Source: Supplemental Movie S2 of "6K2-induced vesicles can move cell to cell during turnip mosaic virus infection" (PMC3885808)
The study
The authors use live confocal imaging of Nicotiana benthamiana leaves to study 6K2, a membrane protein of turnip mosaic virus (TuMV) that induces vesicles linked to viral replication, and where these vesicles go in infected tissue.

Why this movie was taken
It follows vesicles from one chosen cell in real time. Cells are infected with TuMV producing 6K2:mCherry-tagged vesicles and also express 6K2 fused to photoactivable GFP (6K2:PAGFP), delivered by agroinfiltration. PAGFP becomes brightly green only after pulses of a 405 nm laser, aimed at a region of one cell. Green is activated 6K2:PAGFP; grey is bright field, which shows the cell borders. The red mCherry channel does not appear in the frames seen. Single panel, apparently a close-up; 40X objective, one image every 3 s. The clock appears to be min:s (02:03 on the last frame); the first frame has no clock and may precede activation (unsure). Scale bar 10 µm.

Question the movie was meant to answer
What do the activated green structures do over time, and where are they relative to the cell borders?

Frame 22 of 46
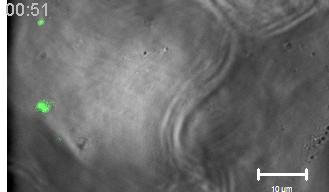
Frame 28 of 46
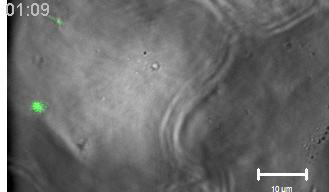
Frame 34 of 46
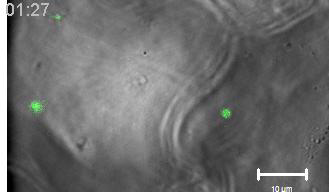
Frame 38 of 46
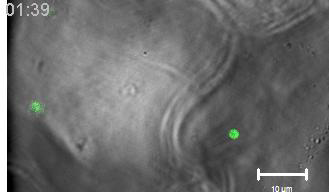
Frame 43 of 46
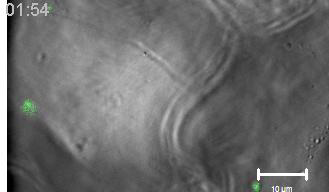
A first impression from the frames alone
A body leaves the wall on the neighbour's side and then shows strong activated 6K2:PAGFP. Seen: at 01:09 a pale body interrupts the neighbour-facing line of the wall. At 01:12–01:18 it rounds up and moves inward without label. It gains PAGFP at 01:21 and is a bright, compact body about 2 µm across by 01:24. No activated 6K2 had been visible beyond this wall before. Known: only photoactivated PAGFP should be bright, so label outside the targeted cell is what intercellular transfer would produce. Inference: a whole 6K2 body, or a large part of one, came from the activated cell. Stray or repeated 405 nm activation, a resident body of the neighbour entering focus, and a slanting wall all remain possible.

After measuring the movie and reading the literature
Labelled virus vesicle appears beyond a cell wall
In one filmed event, a body about 2 µm wide leaves the far side of a leaf cell wall and shows the switched-on green label 12 s later; the authors already published this as a viral vesicle crossing between cells, but the crossing itself is never seen.

What is missing comes first. Whether a vesicle crossed a wall needs a stack or membrane marker, an unbroken track, the red channel and a map of the 405 nm dose. None is available, and the other movie has no photoactivation. This is one event in one movie.

The first reader saw it correctly. A pale body appears at the neighbour-facing edge of the wavy wall, detaches, rounds up and becomes strongly green. Green there is zero until frame 31, just detectable at 01:21 and strong at 01:24, on a body about 2.4 µm wide. In bright field it is above all 32 comparison frames at the same place in every frame from 24 to 31. It is therefore at the wall by 00:57, earlier than reported, and rests there about 10 s, stretched along the wall.

It is not new. The movie was published for this event: the text describes the vesicle going out of focus at the wall and reappearing next door, and Figure 5B puts arrows on the same body at 45, 72, 81 and 99 s.

The interpretation is only partly supported. For it, a bright-field body goes on from near the last green position toward the wall in frames 16-19, sizes are alike, and the activation outline ends short of the wall. The authors' controls count for more than this clip: no spill in 10 calnexin trials, and vesicles next door in 24 of 39 infected cells but 0 of 30 mock-infected cells.

Against it, identity is lost when the green vanishes after frame 15, and again in frames 21-23. The last position before that second gap is not above its local null. Plasmodesmata are tens of nanometres wide (established knowledge), and no dismantled intermediate is seen. A faint patch on the neighbour's side before arrival is within local flicker, so it neither shows nor excludes a resident body. A lobe of the activated cell under a slanting wall also remains possible; I could not measure the overlap.

I put delivery of label from the activated cell at about 40% (intact passage about 20%), a resident body activated by stray light at 30%, passage within an overlapping activated cell at 25% and coincidence at 5%. That green appears late because the body rises into focus is inference. The paper's 70 µm at 0.3 µm/s does not match this clip, which gives about 52 µm at 0.48 µm/s if the track is one body.

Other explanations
1. Same labelled body, still inside the activated cell, passing over or under a slanting wall; about 25%. For: several wall fringes, a single plane, green lost then regained, no membrane marker. Against: the body goes on to (255,183), and the wide view looks like another cell. My automatic distance from the wall failed because the edge finder jumped between fringes, so no overlap distance is claimed.
2. Resident body of the neighbour, activated by stray or out-of-plane 405 nm light, then entering focus; about 30%. For: 6K2:PAGFP is agroinfiltrated into the tissue, so neighbours can carry it (inference); the first visible position is already at the far edge; label appears as the focus changes. A faint patch at (224,95) in frames 18-20 (contrast 10.3-11.7) is only weak support: frames 11-12 reach 10.1-10.2 at the same place. Against: outline stops short of the wall; reported clean calnexin and mock controls, though these do not cover an infected neighbour full of dense 6K2 bodies.
3. An unlabelled organelle and a separate labelled body coincide, or imaging light slowly activates it; about 5%. For: another unlabelled body of similar look drifts through the activated cell. Against: positions run on from bright-field body to green body in frames 31-33.
4. Drift, splice or display artefact: not supported.

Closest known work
PMC3885808 (source, opened): same event, frames and interpretation. Left over: the 10 s rest at the far edge, the two tracking gaps and the speed mismatch, which are details and not a new finding. PMC3789768 (opened in passages): TuMV spread measured by 6K2:mCherry with GFP-HDEL; population level, no single body followed. PMC11481689 (opened in passages): states that viral replication organelles traffic through plasmodesmata; concerns reticulons. PMC2891837 (title and abstract only): P3N-PIPO and CI complexes at plasmodesmata; no vesicle crossing.

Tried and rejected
Drift, splice and display scaling as cause. Tracking through frames 21-23: candidates of contrast 7-11 jump between fringes. Plain-background null (99th percentile 5.6): too lenient near the wall, replaced by a null at the same place. Pale patch as proof of a resident body: within local flicker. Distance from the wall: edge finder unreliable. Intensity matching before and after: clipping, focus change and bleaching of the other green body from about 14,000 to 5,300.

